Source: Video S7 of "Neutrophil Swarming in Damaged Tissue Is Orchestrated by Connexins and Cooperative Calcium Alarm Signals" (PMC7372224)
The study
The authors wound living, anaesthetised zebrafish larvae about 3 days old, film their neutrophils, and test what calcium signals and the connexin channel Cx43 do in these cells.

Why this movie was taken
It is part of the wound infection experiments. Larvae sit in medium containing Pseudomonas aeruginosa PAO1 and are laser-wounded and imaged by two-photon microscopy. Green is GCamp6F, a calcium sensor expressed in neutrophils (brighter when calcium rises). Magenta is Syto62, which labels the bacteria. After a title card come several clips: one control sibling, then two larvae whose neutrophils express dominant-negative Cx43 (Cx43 DN), which inhibits the channel. In these, left is the merge and right is magenta alone; arrows mark the wound core, dotted lines outline the larva and the bath. Scale bar 25 µm, one frame per 30 s. The last two clips are 3D views of samples of the first two movies, with segmented bacteria at the wound core in light magenta (scale bar 50 µm).

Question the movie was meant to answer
How do neutrophils and bacteria at a laser wound behave over time, and does this differ between control and Cx43 DN larvae?

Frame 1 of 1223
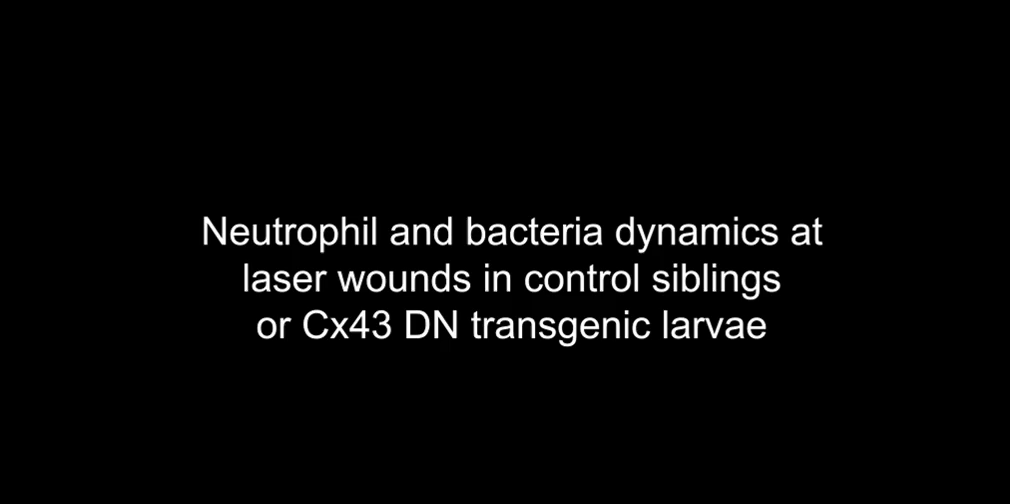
Neutrophils are the first leukocytes to reach damaged tissue, and in these zebrafish larvae they must also deal with *Pseudomonas aeruginosa* in the bath, for which a laser wound can open a way through the epithelium. In other work, dying and stressed cells at a wound release ATP and other danger signals, and neutrophils follow these and chemoattractants such as LTB4 toward the damage. Arriving cells can release more attractant, so that neutrophils gather into a dense cluster, or swarm. Cx43 forms hemichannels that can let ATP out of a cell; this ATP can open calcium-permeable P2X receptors or act through other purinergic receptors, raising calcium and promoting LTB4 synthesis.

The experiment breaks this possible loop within the neutrophils by expressing dominant-negative Cx43. GCaMP6F will report both where neutrophils are and when their calcium rises, although a dim cell may simply have low calcium. Syto62 will show where bacteria collect. If Cx43 supports clustering and defence, Cx43 DN neutrophils should probably gather less tightly at the wound core and leave more bacteria there.

Only the title card, naming control and Cx43 DN larvae, is visible, so the state of the wound, neutrophils and bacteria cannot yet be judged.

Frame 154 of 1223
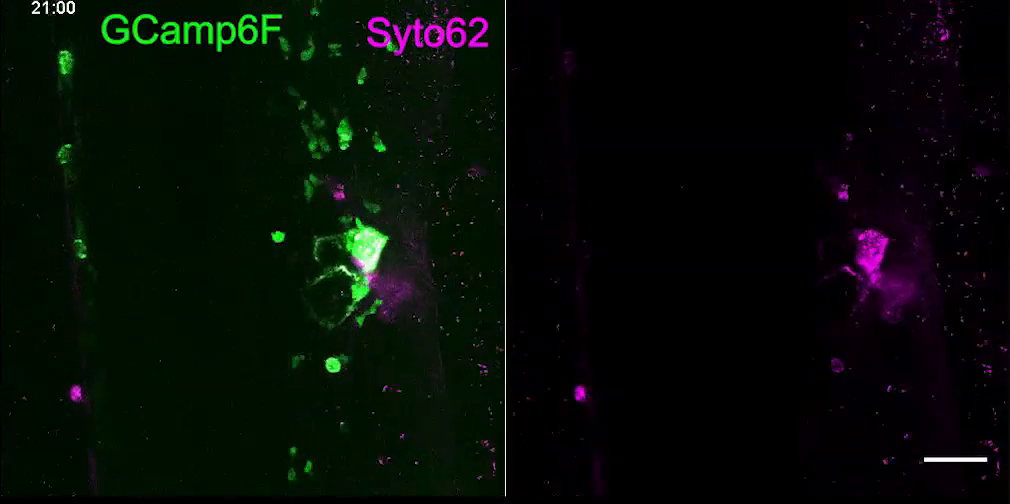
In this control larva, neutrophils sound a brief calcium alarm, bacteria arrive next, and the swarm follows. At 0:30, just after wounding, GCaMP6F is high in cells beside the wound and along the body, and most dim by 1:00, as after a short pulse of ATP or a similar signal. The large rounded structures at the wound keep their signal, so they are probably autofluorescent damaged tissue. By 2:30 *P. aeruginosa* has gathered in a dense cloud in the bath and Syto62 fills the core. Such speed suggests swimming toward solutes leaking from broken cells; at scratch wounds in airway cell cultures, these bacteria arrive within minutes and largely disperse by about 15 min, attracted by leaked amino acids (PMC4816407). Here the cloud condenses by 6:00 and shrinks to a patch by 9:00, when only the first neutrophils touch the core, so its dispersal probably reflects a fading leak rather than killing.

From 13:30 to 21:00 neutrophils pack over the core and its inner edge, where GCaMP6F becomes very bright. This fits a calcium-active swarm sealing off the entry site, although cell density adds to the signal. Syto62 persists under the cluster, so bacteria are not shown to be cleared; the dye may also stain nucleic acid from dead host cells.

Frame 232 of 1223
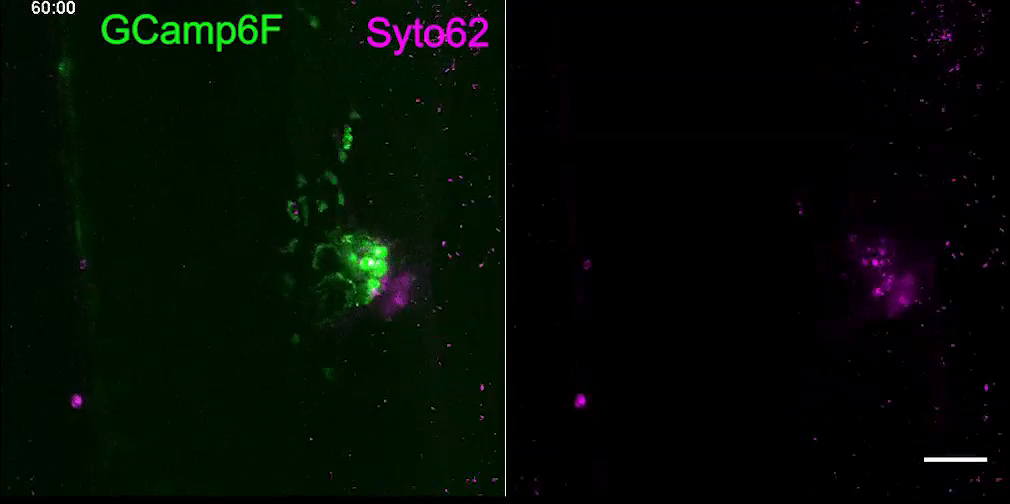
The control swarm builds to a compact plug, then begins to loosen. Between 21:00 and about 40:00, neutrophils stream in mostly from one side, in a file along the flank, and the cluster spreads over the core. This is consistent with a sustained attractant gradient, perhaps relayed by swarming cells. By 60:00 the stream has thinned and the cluster resolves into separate rounded, dimmer cells, so recruitment is probably waning as calcium activity falls. Neutrophils far from the wound dim too, so bleaching or focus may contribute.

Within the core, Syto62 changes from a near-continuous mass into discrete spots among the neutrophils. This could reflect bacteria engulfed into phagosomes or broken up, but stained nuclei of dying cells would look similar. The patch just outside the cluster weakens around 34:30–46:30 and strengthens again by 54:00–60:00, so bacteria seem contained rather than eliminated. The curved outlines on the inner side hardly move, which suggests damaged tissue rather than migrating neutrophils.

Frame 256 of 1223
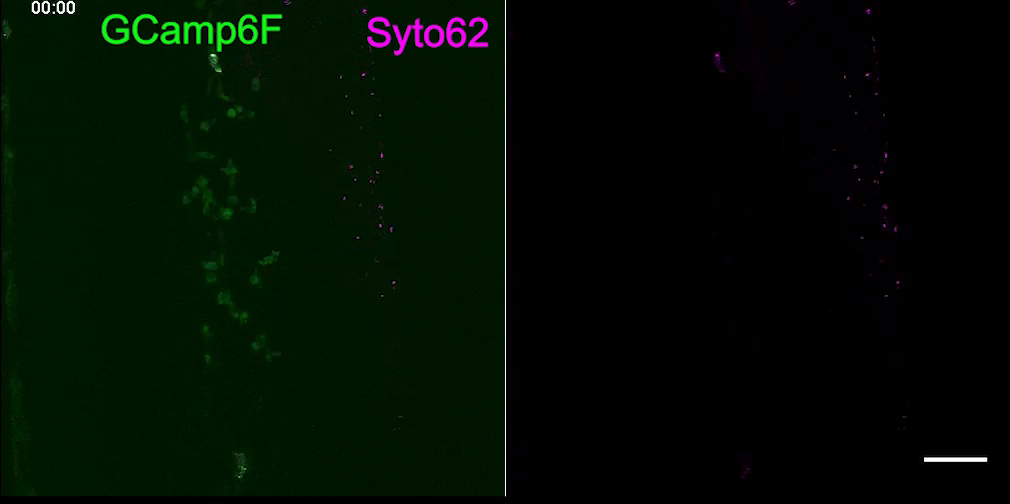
The movie now restarts in a different larva, whose neutrophils express Cx43 DN, so the missing cluster is not the control swarm dispersing. At 00:00 this larva appears to be at its baseline: roughly thirty neutrophils lie scattered in a band along the body axis, probably in the caudal hematopoietic tissue, which borders the ventral fin. Their uniformly dim GCaMP6F suggests resting calcium, with no bright focus of activity. Having so many cells nearby matters, because a weak swarm later could not easily be blamed on a lack of neutrophils.

*P. aeruginosa* is present as separate specks, many in a row some way out from the band, perhaps along the fin or another surface, with no dense cloud or Syto62-filled core. Neither damaged tissue nor a leak attracting bacteria is evident yet. The two brighter bodies at the ends of the band also show faintly in the Syto62 channel, so they are probably autofluorescent pigment cells rather than calcium-active neutrophils. Nothing here yet tests Cx43.

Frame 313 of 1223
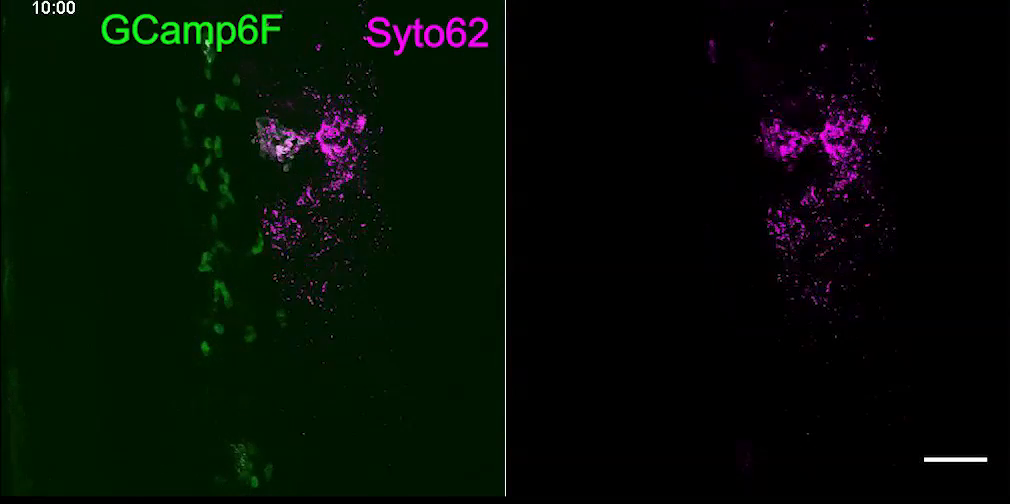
Cx43 DN neutrophils still sense the damage: by 01:00, just after laser wounding, GCaMP6F flares in cells all along the band, including cells far from the wound, then fades by 02:30. Their earlier dimness therefore did reflect low calcium. ATP from broken tissue cells, whose channels are not blocked, could probably trigger this alarm response, though pressure or osmotic shock might contribute. The round void at the wound, collapsed by 01:30, is probably a laser-induced bubble with an autofluorescent damaged rim.

*P. aeruginosa* then collects progressively, as scattered cells at 02:30, coating the core by 05:30 and forming dense masses in and just outside it by 10:00, with a second patch farther along the flank. This suggests continued attraction to leaking solutes, with adhesion or trapping.

Neutrophils become more elongated, but most stay in the band and none clearly cluster at the core. Few control cells had arrived by 9:00 either, so a swarming defect is not yet shown.

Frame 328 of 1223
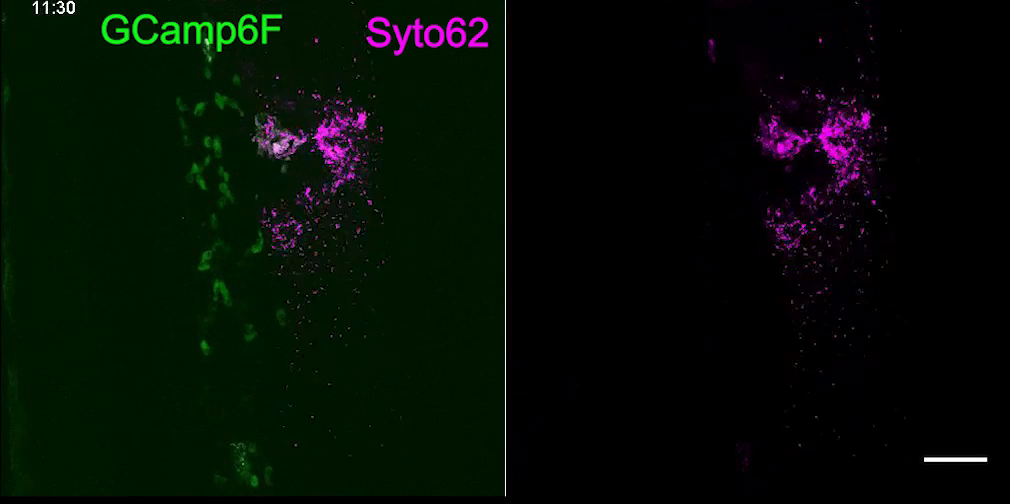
Two bacterial populations now separate: a retained one at the wound and a loose one that is dispersing. The outline at 10:30 places the core within the larva's broken margin, the largest *P. aeruginosa* mass in the bath just outside, and the second patch on the larva's surface farther along the flank. All three largely hold their places through 11:30, suggesting bacteria that are attached or trapped in leaked material. The looser cells spread tens of micrometres away along the flank and thin out. As in the control, this fits a weakening attractant gradient, though bath flow could also carry them.

Cx43 DN neutrophils barely respond over these 90 seconds. Nearly all stay in the band with low, steady GCaMP6F, and even the cell beside the second patch stays put. Nearby bacteria alone are therefore not drawing them in yet. The GCaMP-channel signal at the core keeps its shape, so it is probably still damaged tissue rather than a swarm. It remains too early to call this a defect.

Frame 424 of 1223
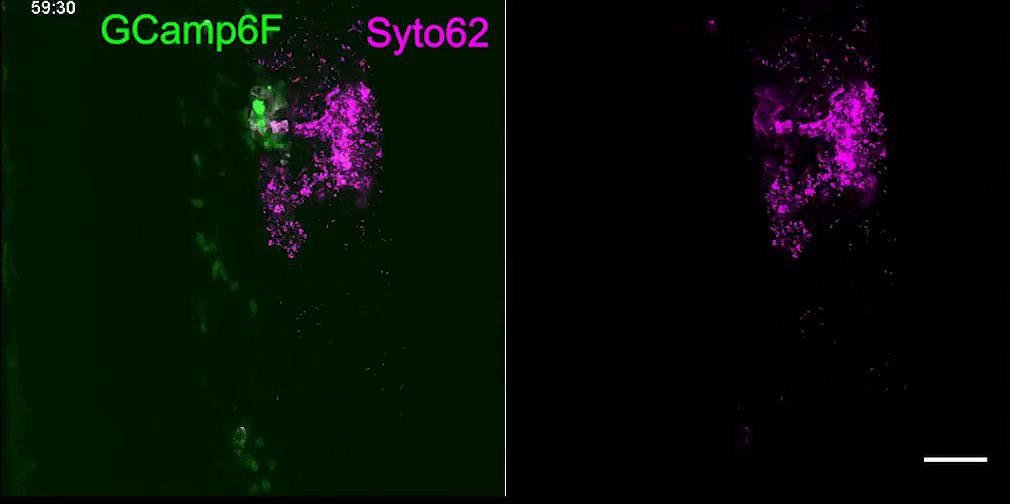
Cx43 DN neutrophils do reach the wound, but late and in small numbers, while *P. aeruginosa* establishes itself largely unopposed. At 28:00 the core still lacks a neutrophil cluster, whereas the control had a packed one by 21:00. A few cells arrive around 35:30–43:00 and form a small, loose group by 52:00–59:30. The nearest part of the band empties, although its general dimming could partly be bleaching. This fits weak swarm amplification, but one larva per group cannot exclude ordinary variation.

Several arrivals show very high GCaMP6F, so Cx43 inhibition has not abolished calcium rises at the wound. ATP from dead tissue could drive these, as could bacterial toxins or neutrophil injury.

The outer bacterial mass thickens and joins the flank patch and the core through narrow bridges, suggesting adhesion and perhaps growth. My fading-gradient explanation therefore applies at most to the loose cells. Core Syto62 becomes more diffuse before neutrophils arrive, so that loss is not their killing; a compact deposit persists beneath them.

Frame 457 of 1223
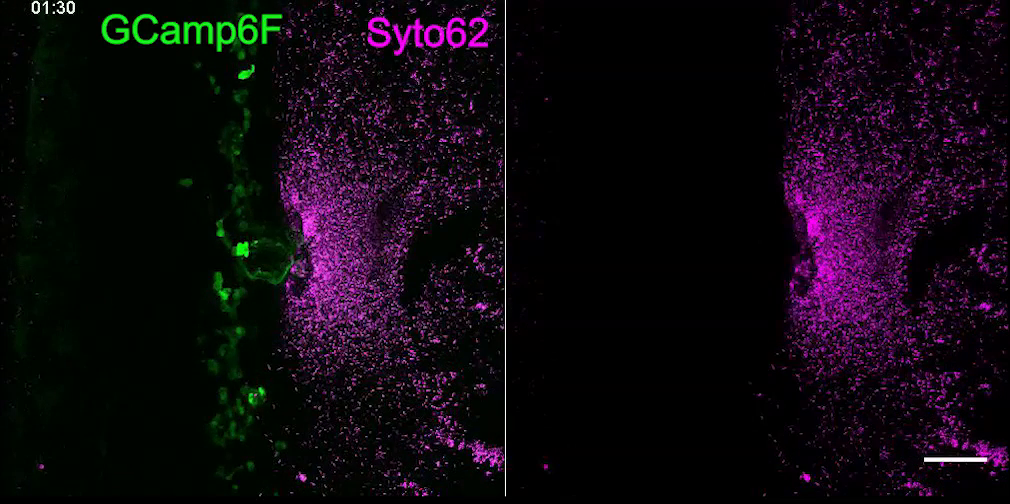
A second Cx43 DN larva now enters, and its wound draws in *P. aeruginosa* within about 30 seconds. Bacteria are spread through the bath at 01:00, but by 01:30 they form a dense cloud against the broken flank. That is far too fast for growth. Clumps farther out in the bath barely move while single cells crowd in, favouring swimming toward leaked solutes over bulk mixing. Bacteria are entering notches at the margin, but Syto62 does not yet fill the damaged interior. The bath starts with more bacteria than in the first Cx43 DN larva, which could explain the quicker build-up.

Many Cx43 DN neutrophils near the wound have bright GCaMP6F at 00:30–01:00, then most dim by 01:30, though one beside the damage rim stays bright. This resembles the earlier alarm response and again suggests that early calcium rises do not require neutrophil Cx43. The neutrophils remain in their band, so swarming is still untested here.

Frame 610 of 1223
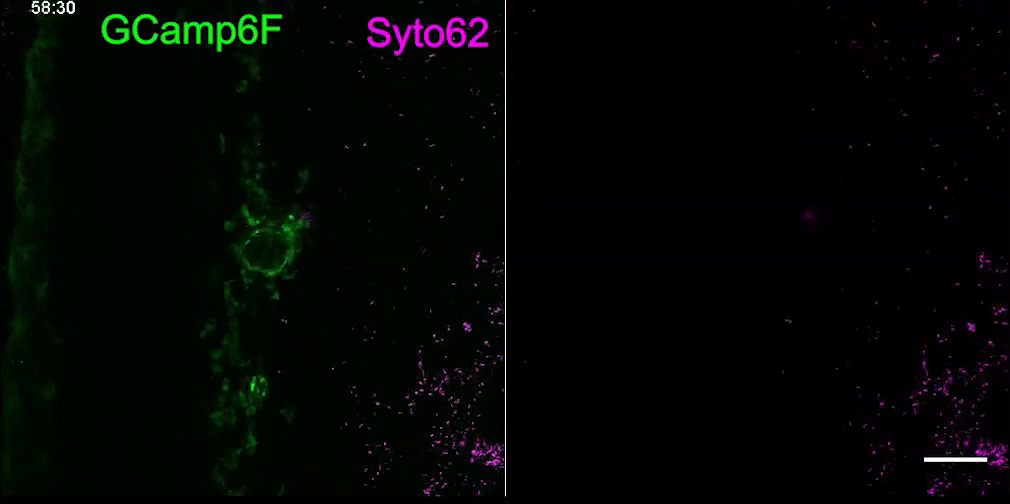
In this Cx43 DN larva, *P. aeruginosa* accumulates at the wound in waves and is finally lost in one step. By 03:30 it packs densely against the broken margin, yet by 07:30–09:00 more than nine-tenths of that mass is gone and the bath cloud has dispersed, before neutrophils gather, so a fading attractant leak is more likely than killing. From 10:30 a smaller, compact clump rebuilds there, probably by adhesion, and holds its size until 40:30. By 42:00 it has vanished, leaving a faint trace. Such an abrupt loss suggests that it broke off whole; gradual killing would not look like this. The damage rim stays in view and tissue on the larva's far side brightens only slowly throughout, so a sudden focus shift is less likely.

Cx43 DN neutrophils reach the wound slowly. A single calcium-bright cell sits between the rim and the bacteria at 07:30–10:30, a few are at the outer edge by 19:30, and a small group with raised GCaMP6F surrounds the rim by 46:30, then dims. They form a loose ring, not the control's packed plug, and show no clear Syto62 inside, so they have not visibly engulfed the clump. Poor clustering is thus similar in both Cx43 DN larvae, but lasting bacterial build-up is not.

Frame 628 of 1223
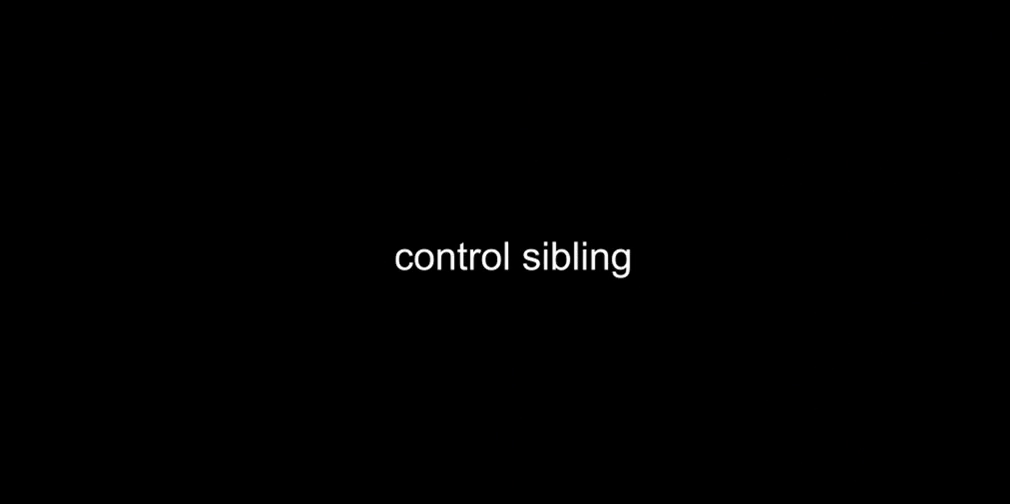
The second Cx43 DN larva ends its hour without a late swarm: at 60:00 its neutrophils still form the same loose, dim ring around the damage rim. Only a faint Syto62 trace remains at the margin, although the bath still holds many bacteria. Bacterial supply has therefore not run out, and the wound has probably stopped attracting or retaining them, unless the remaining clump lies out of focus.

The movie now turns to segmented bacteria at the wound margin, starting with the control, but only titles are visible so far. Depth should help show whether the control's neutrophils cover, surround or contain the Syto62 deposit. Segmentation alone cannot tell live bacteria from killed ones or from stained host nuclei. These views reuse the first two larvae, so they cannot serve as independent replicates, and they leave out this second Cx43 DN larva, where bacteria did not visibly persist in bulk.

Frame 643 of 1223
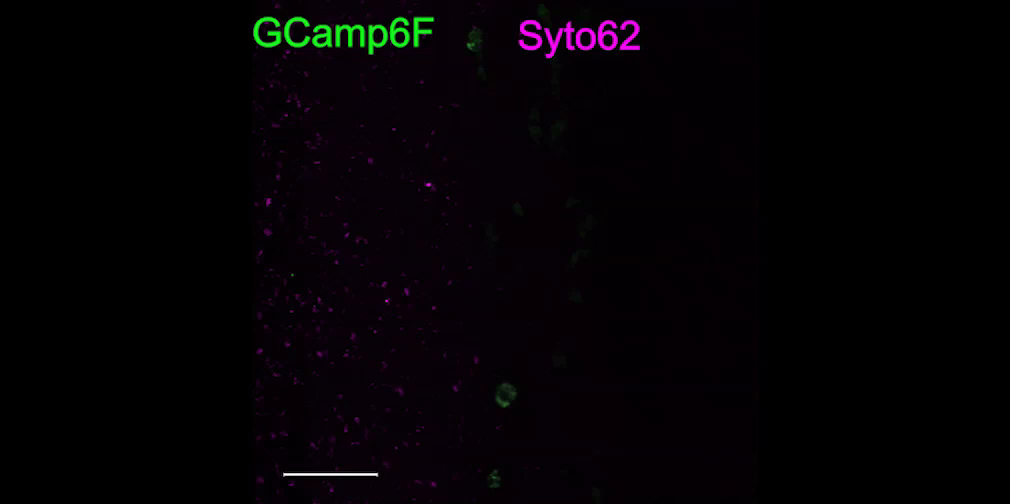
The control larva is shown here in an apparently pre-wound state, with its epithelium still keeping *P. aeruginosa* out. Syto62-labelled bacteria are scattered through the bath as separate specks and become sparse at the larva's flank, with almost none inside. They form no cloud, and no deposit fills a core, so there is no sign yet of a leak attracting them or a breach letting them in.

About a dozen or more neutrophils lie singly or in small groups along the body, with no cluster, so the later plug must be assembled by recruitment. They look no more numerous than the neutrophils in the first Cx43 DN larva at baseline, which argues against a larger local supply explaining the control's denser swarm, although dim cells could be missed. The brighter ring-shaped body near the flank may be an autofluorescent pigment cell. Beside this body the neutrophils are dim, which suggests low resting calcium before any damage.

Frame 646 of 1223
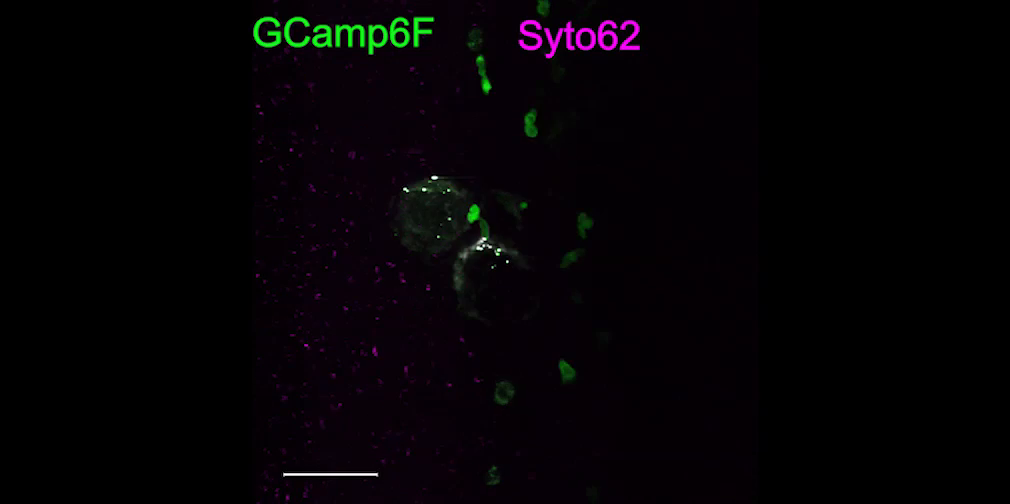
Laser damage has now breached the control larva's flank, and its neutrophils answer with a calcium rise before they gather. GCaMP6F brightens in cells touching the wound and in others tens of micrometres along the body, while bacterial Syto62 and the ring-shaped, probably autofluorescent body do not brighten with them. Cells that were dim in place now shine, so this is a calcium rise and not an arrival. Cx43 DN cells flared in the same way, so this first alarm likely comes from ATP or other signals from broken tissue, with little need for neutrophil Cx43.

Two rounded damage structures, one bulging into the bath, are probably laser-induced bubbles or extruded tissue. Their bright points appear in both channels, which fits autofluorescent debris better than bacteria. The neutrophils squeezed between them were probably already nearby. *P. aeruginosa* remains scattered in the bath, so the neutrophils' calcium response precedes visible bacterial accumulation.

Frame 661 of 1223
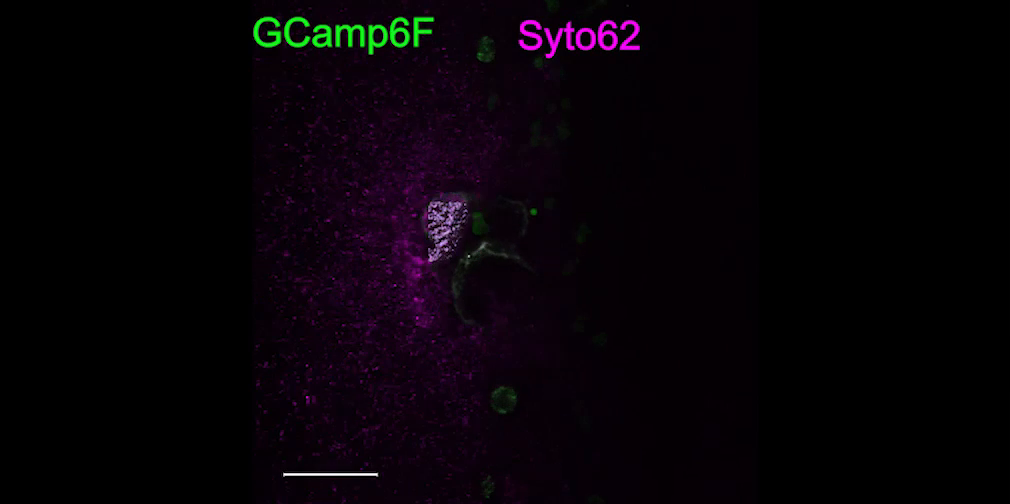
The control neutrophils' calcium alarm is brief, and *P. aeruginosa* occupies the wound before any swarm forms. GCaMP6F drops first in cells along the body, while a neutrophil wedged between the damage structures stays bright longer. This fits a short pulse of ATP or similar signal, with stronger or longer exposure beside the broken tissue. That neutrophil later rounds up and dims, through falling calcium or possibly injury.

The structure bulging into the bath shrinks before the segmented bacterial deposit appears within it, so it is probably a collapsing bubble or leaking damaged tissue that becomes the core. Bacteria then multiply in number across the bath and crowd against the margin, far too fast for growth, so they probably swim in from outside the imaged region. The larger hollow structure farther in stays mostly free of Syto62, suggesting that local access or retention matters. The deposit's straight outer edge is probably an analysis boundary, so bacteria just outside go uncounted. No neutrophils have visibly been recruited yet.

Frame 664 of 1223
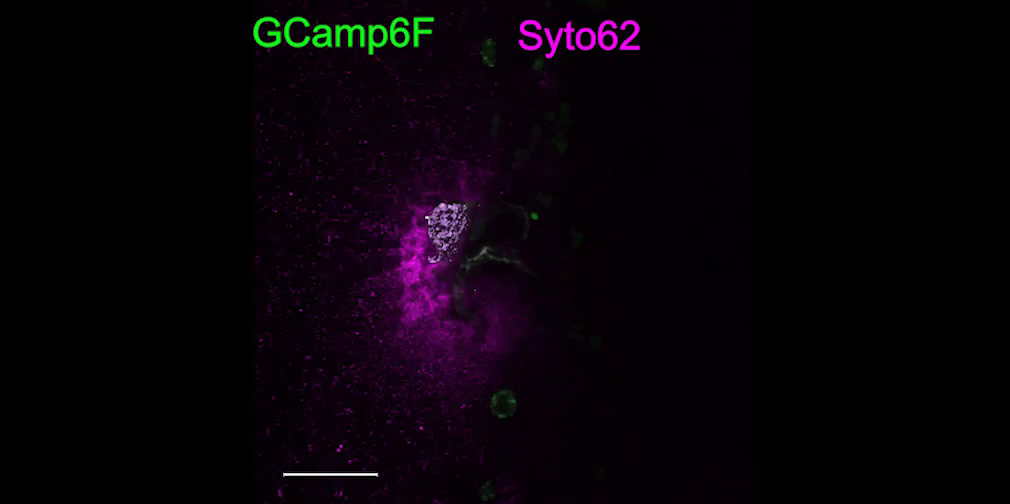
*P. aeruginosa* is now concentrating at the control wound, still ahead of any neutrophil swarm. Within about half a minute the loose bacterial haze condenses into a mass roughly twice as bright against the broken margin, while the bath farther out thins slightly. That redistribution is too fast for growth and fits swimming toward leaked solutes, with adhesion or trapping at the edge. The densest bacteria lie outside the segmented core deposit, which changes little, so the segmentation misses much of the wound's bacterial load.

A diffuse Syto62 haze now also spreads over the larger hollow structure as its rim partly fades, so my earlier view that it excludes bacteria held only briefly. Whether these bacteria are inside it or above it in depth is unclear.

The neutrophil wedged between the damage structures almost vanishes. Its calcium may have returned to rest, but lysis with loss of GCaMP6F is also possible. Neutrophils along the body stay dim, with no cluster at the core.

